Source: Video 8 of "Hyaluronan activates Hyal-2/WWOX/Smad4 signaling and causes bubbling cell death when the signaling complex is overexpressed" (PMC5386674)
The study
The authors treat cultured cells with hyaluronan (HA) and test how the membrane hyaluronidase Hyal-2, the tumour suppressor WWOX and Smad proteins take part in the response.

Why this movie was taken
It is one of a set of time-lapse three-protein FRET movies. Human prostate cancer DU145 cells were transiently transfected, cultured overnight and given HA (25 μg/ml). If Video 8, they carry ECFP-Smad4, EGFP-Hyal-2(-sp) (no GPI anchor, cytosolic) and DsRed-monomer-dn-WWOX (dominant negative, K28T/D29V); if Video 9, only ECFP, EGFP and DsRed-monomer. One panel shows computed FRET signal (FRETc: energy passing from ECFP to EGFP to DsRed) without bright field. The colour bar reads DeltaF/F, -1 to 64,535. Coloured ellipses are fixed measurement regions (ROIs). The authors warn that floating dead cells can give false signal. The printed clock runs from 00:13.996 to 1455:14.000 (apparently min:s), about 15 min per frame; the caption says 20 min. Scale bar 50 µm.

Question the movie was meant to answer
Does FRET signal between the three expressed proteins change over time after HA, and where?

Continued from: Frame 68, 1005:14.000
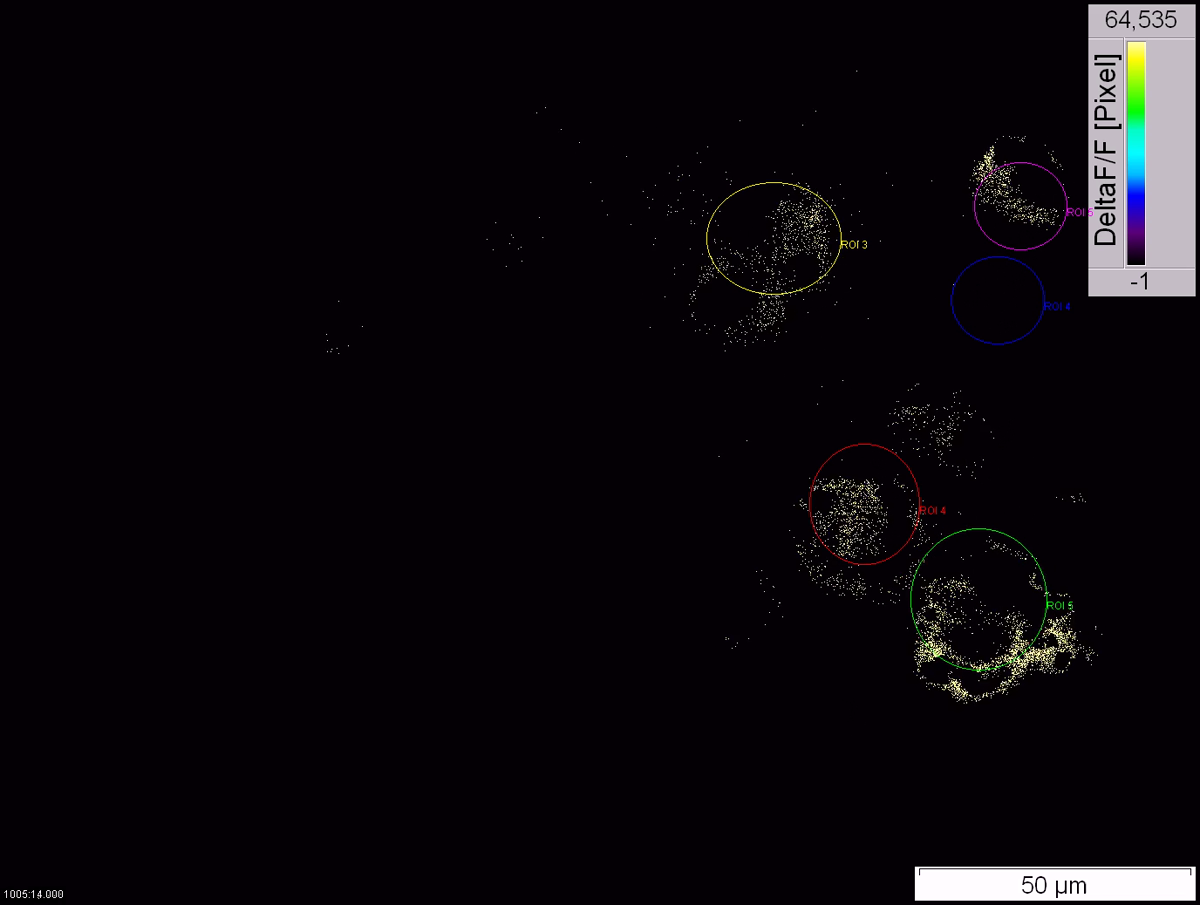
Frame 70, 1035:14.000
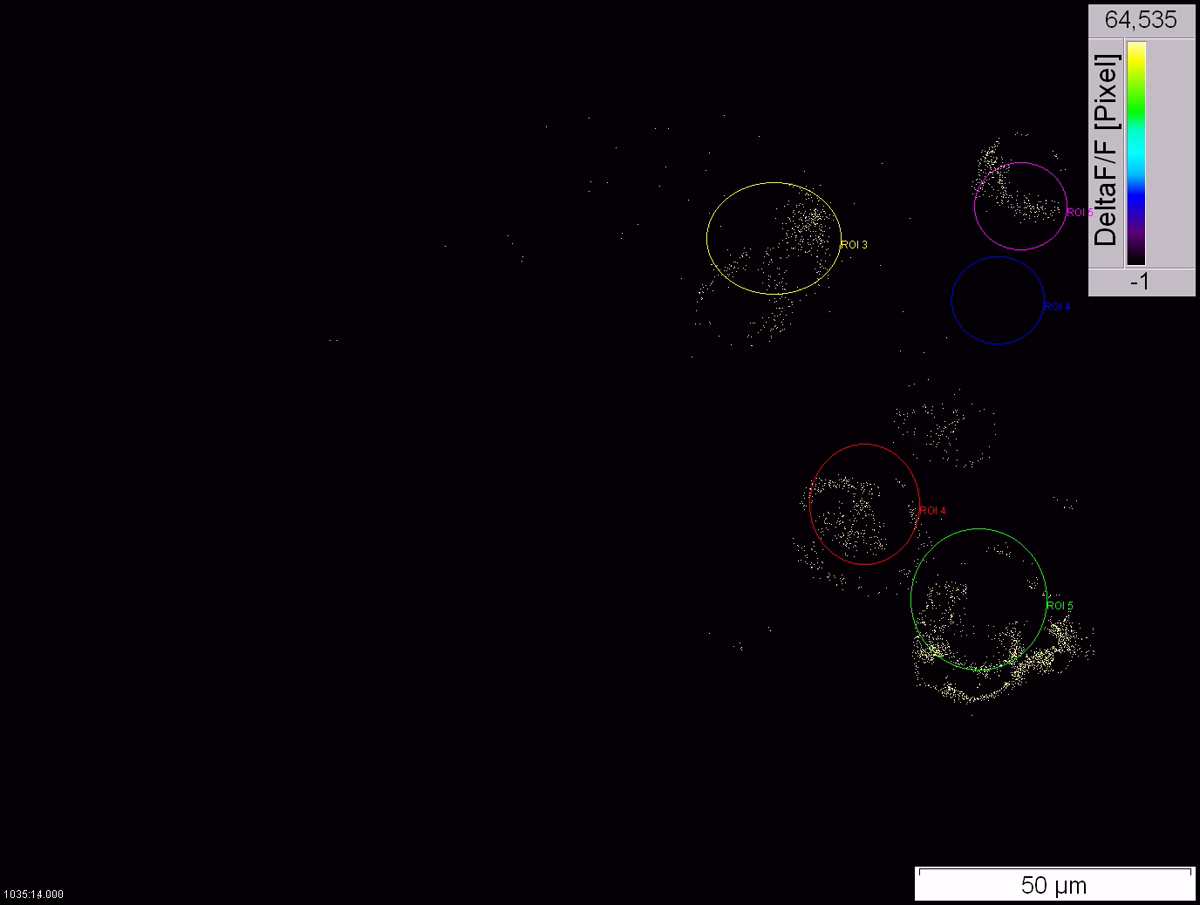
The cells hold three-protein proximity nearly steady to 1020 min, then lose much of it together by 1035 min. FRETc falls by about half in ROI 3, ROI 4, the cell above ROI 5, the ROI 5 cell and the upper ROI near the scale, and by about a third in the neighbour and the crescent below. This is another shared dip, so focus or threshold explains it better than complexes coming apart in step.

Inside ROI 5, the last sparse points across the former partition are gone by 1035 min. As they were already going while the group was bright, the merging of the two empty areas is probably real and not just thinning signal. One large vacuole or bubble, or a nucleus beside one, would fit. The crescent below persists, bounded by a thin, continuous outer rim, probably cortical cytoplasm. The neighbour's opening closes again into linked clusters, as a moving protrusion or bleb might.

In ROI 4, the pocket between the upper band and the body is clear at the left again, so it has now outlasted several swings, which favours a real vacuole or organelle-rich zone. The rim below ROI 3 also survives, sparsely.

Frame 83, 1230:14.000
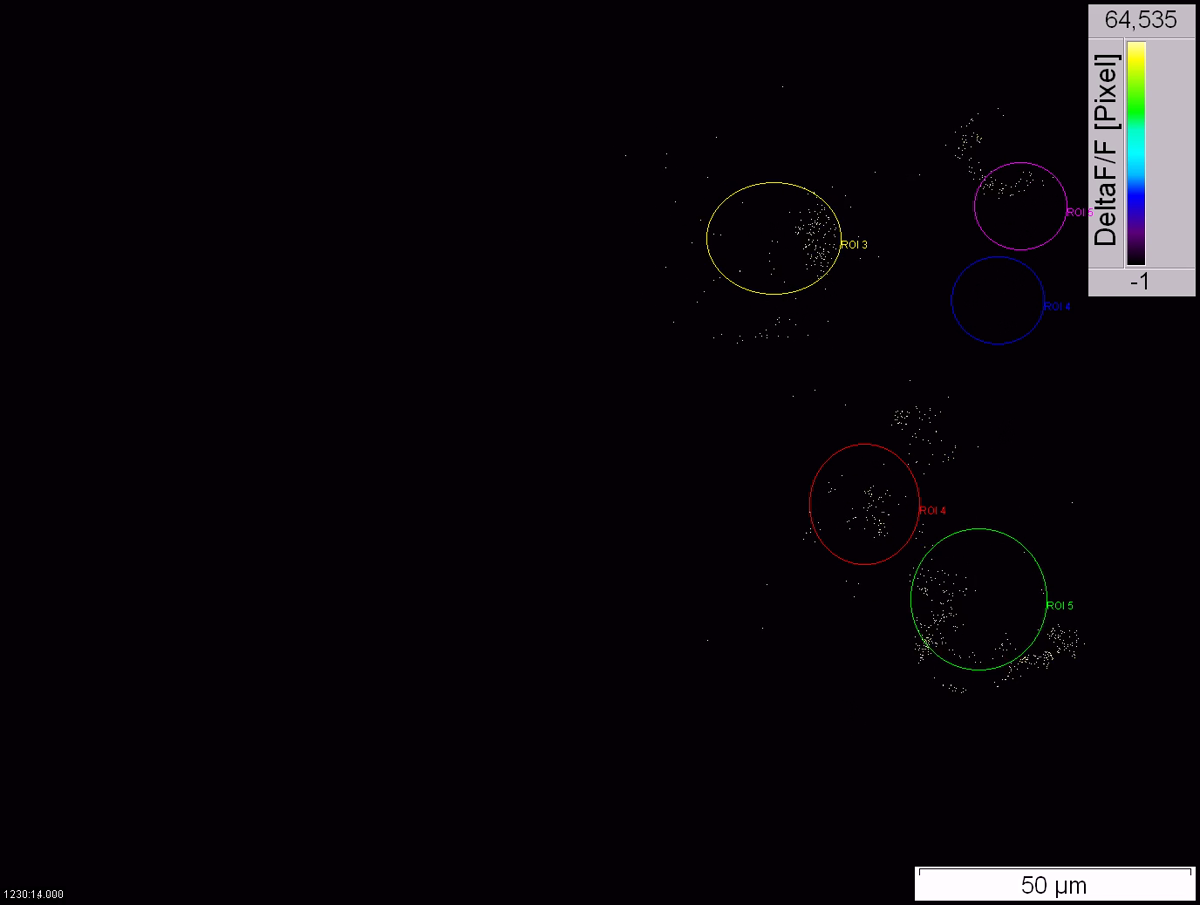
The cells now lose three-protein proximity in a way that earlier dips did not. FRETc still swings, but each rebound is weaker: by 1065 min it reaches only about two thirds of the 945 min level, about half at 1140, about a third at 1185, and it is sparse by 1230 in ROI 3, ROI 4, the cell above ROI 5, the ROI 5 group and the upper ROI near the scale. ROI 4 fades fastest, and the cell above ROI 5 keeps the most. Complexes may be coming apart, or protein levels may be falling. Photobleaching or slow focus drift would also lower every cell together, though not so unequally, so later frames must show whether the loss lasts.

The margins fade most. ROI 4's outer rim and upper band largely disappear, leaving a small inner cluster, and the rim below ROI 5's crescent breaks into fragments. Thin peripheral cytoplasm would drop below detection first, so this need not mean proteins move inward. Within ROI 5, the left band loosens into a diffuse patch from about 1170 min, probably through redistribution or cell shape change, while the large empty area persists.

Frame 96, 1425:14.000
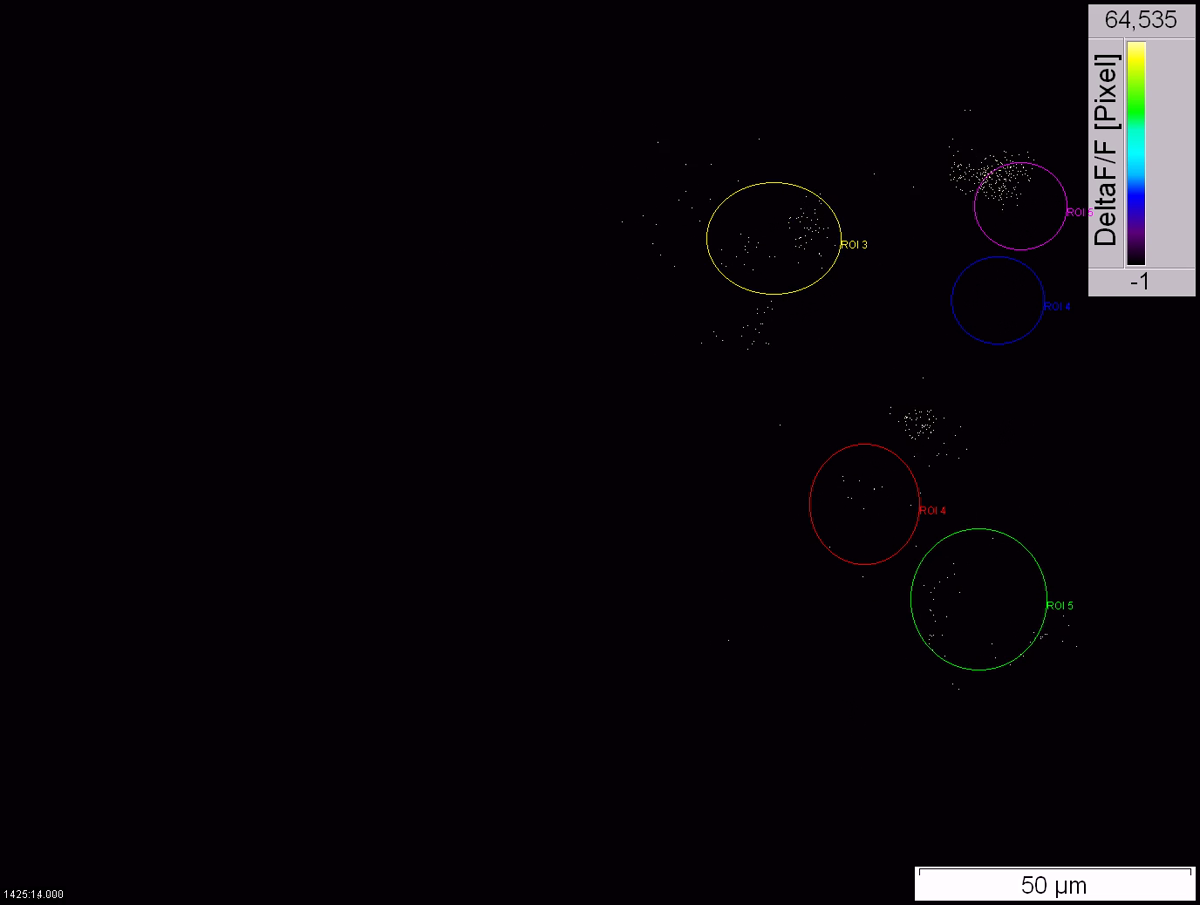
The cells now part ways: the ROI 5 group and ROI 4 lose nearly all three-protein proximity, while the upper ROI cell near the scale and the cell above ROI 5 hold theirs apart from shared dips. The 1230 min loss was partly a dip, since FRETc rebounds everywhere except the crescent's rim by 1245 min. Around ROI 5, however, it is sparse by 1320 min, recovers only partly at 1350 and 1395, and almost vanishes by 1425. ROI 4 fades just as far. Complexes may be coming apart there, or the cells may be losing the proteins, dying or leaving focus.

In the upper ROI cell, FRETc stays near the 1245 min level or slightly above it until 1410 min, well below mid-movie, while the bent band becomes a compact mass, dense at 1395 min and still clear after the shared dip at 1425. Cell contraction or rounding could crowd the proteins there. The cell above ROI 5 also draws its signal into a compact patch, clear at 1395 min and small only in the 1425 dip. Cells that hold while others fade argue against uniform bleaching or focus drift, though a tilted focus remains possible. ROI 3 still swings, its signal split into two patches by about 1290-1350 min, perhaps through a change in cell shape.

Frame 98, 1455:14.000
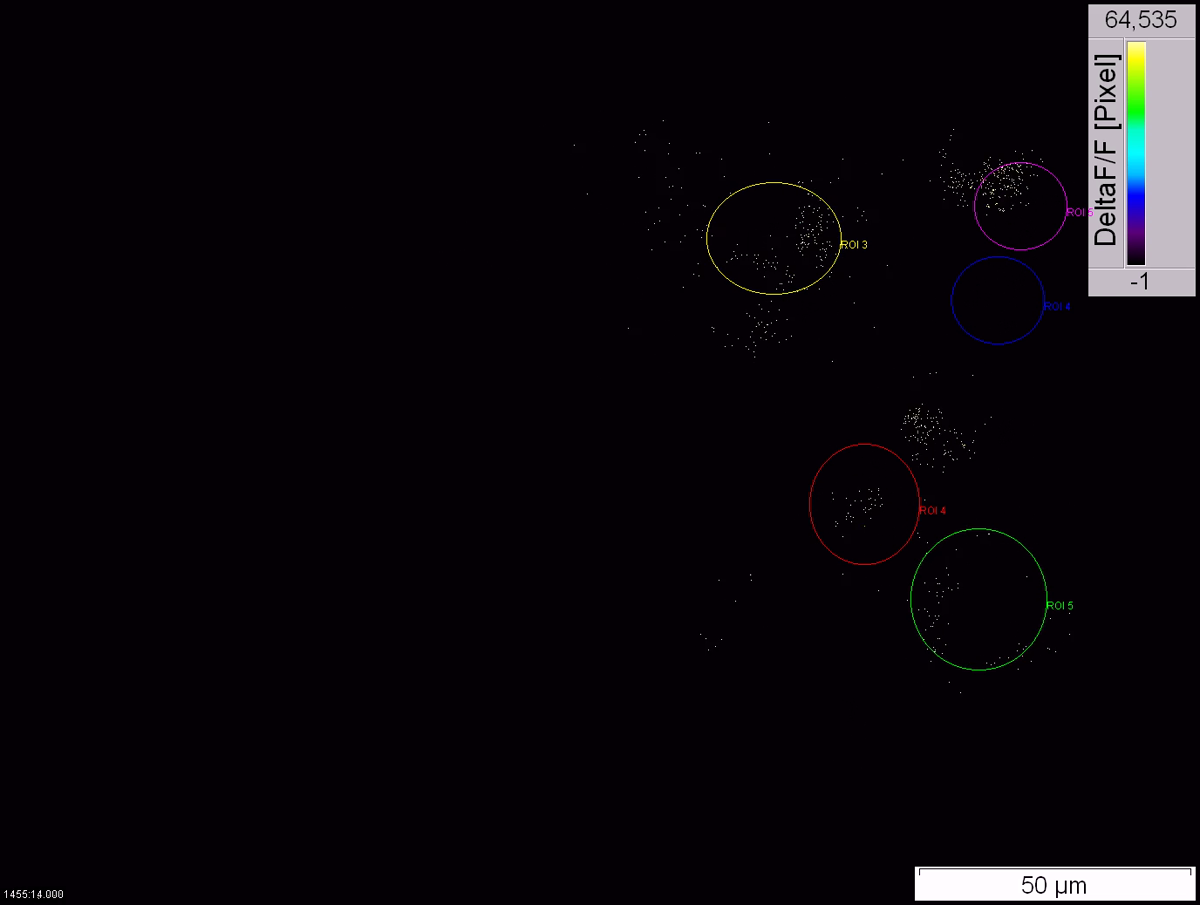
The cells partly regain three-protein proximity as the movie ends, so the 1425 min loss was partly another shared dip. FRETc rebounds by 1440 min in ROI 3, in ROI 4 and in the cell above ROI 5, then mostly holds.

The split between cells outlasts the dip. The cell above ROI 5 ends with about 60% of its signal at 810-945 min, the upper ROI cell near the scale with about 40% and ROI 3 with nearly 30%. ROI 4 keeps under 10%, as a small inner cluster without its outer rim, ROI 5 about 4%, as a thin left band and lower-edge fragments, and its neighbour almost nothing. Complex loss, falling protein levels, cell death or a local focus change would all fit. The upper ROI cell keeps its compact mass, while ROI 3's two patches reconnect along the lower edge, probably as the cell changes shape.

Over the movie, FRETc rises hours after HA, mainly around probable cytoplasm, then diverges between cells. It stays sparse compared with the set's movie of normal WWOX, and what is probably its fluorophore-only movie shows similar scatter and rims. Neither HA nor specific binding can therefore be credited.

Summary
From other work, HA can engage Hyal-2, which recruits WWOX and Smad4 to control transcription and, when overproduced, cell death (PMC5138198); dominant-negative WWOX is reported to block that assembly (PMC5864757). If this is Video 8, these DU145 cells carry cytosolic Hyal-2 and that mutant WWOX, making the movie a negative control. FRETc began sparse, vanished everywhere at 15 min, returned by 45 min and fluctuated without a common build-up until about 390 min. It rose in most signalling cells from about 510-525 min and peaked, with dips, at 810-945 min. From about 1020-1065 min rebounds weakened, and the cells diverged: by 1455 min ROI 5, its neighbour and ROI 4 kept under a tenth of their peak-period signal, while the cell above ROI 5, the upper ROI cell and ROI 3 kept about 30-60%. FRETc lay mainly in bands and masses, probably cytoplasmic, around empty areas. In ROI 5 two such areas ran together after 945 min; ROI 4's cell probably turned or changed shape. Cells rose and fell together from frame to frame, so the short swings probably reflect focus or detection, not synchronised assembly and breakdown.

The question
Partly. FRETc does change: it is sparse at 00:13.996, dense at 735, 810, 870 and 945 min, and nearly gone from the ROI 5 group and ROI 4 at 1455 min. It concentrates around empty areas in the ROI 5 group and in a mass and outer rim in ROI 4, while the lower ROI near the scale empties early. But this is not good evidence for assembly. At its peak the signal fills under half of the densest 10 µm patch. In what is by file order the fluorophore-only movie it fills about 60%, with similar scatter and rims around empty areas; in the matching movie with normal WWOX it fills essentially all, and the total signal is over five times larger. The antisense Hyal-2 movie also rises and falls over hours, though on another display scale. This fits the authors' caption of no signalling for both candidate movies. Expression, crowding, focus and dying cells could produce the changes seen; there is no untreated movie, cell numbers differ between movies, and fixed ROIs miss moving cells.

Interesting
1. In ROI 5 a partition divides an upper empty area, about 10-14 µm across, from a lower one from about 675 to 945 min. It is lost by 960 min and does not return when the signal rebounds. Two vacuoles or bubbles could have fused, or overlapping cells moved apart; bright field in the normal-WWOX movie shows rounded and ballooning cells with signal beside clear spaces. Confidence: moderate in the loss, low in its cause. Test: bright field, nuclear and membrane dyes, z-stacks.

2. A crescent below ROI 5 with a thin outer rim persists while small openings beside it come and go; the rim breaks up by 1230 min and is nearly gone by 1455 min. This could be blebbing, vacuolation or a swelling bubble, perhaps preceding death or detachment. Confidence: low. Test: a membrane dye, annexin V and a dye that enters dead cells.

3. Cells part ways late: three hold part of their signal while ROI 4 and the ROI 5 group lose most of theirs, which uniform bleaching would not do. Expression level, cell state or rounding might decide. Confidence: moderate in the divergence, low in the cause. Test: track whole cells in z-stacks, measure each protein, and compare fluorophore-only and no-HA cells on one display scale.

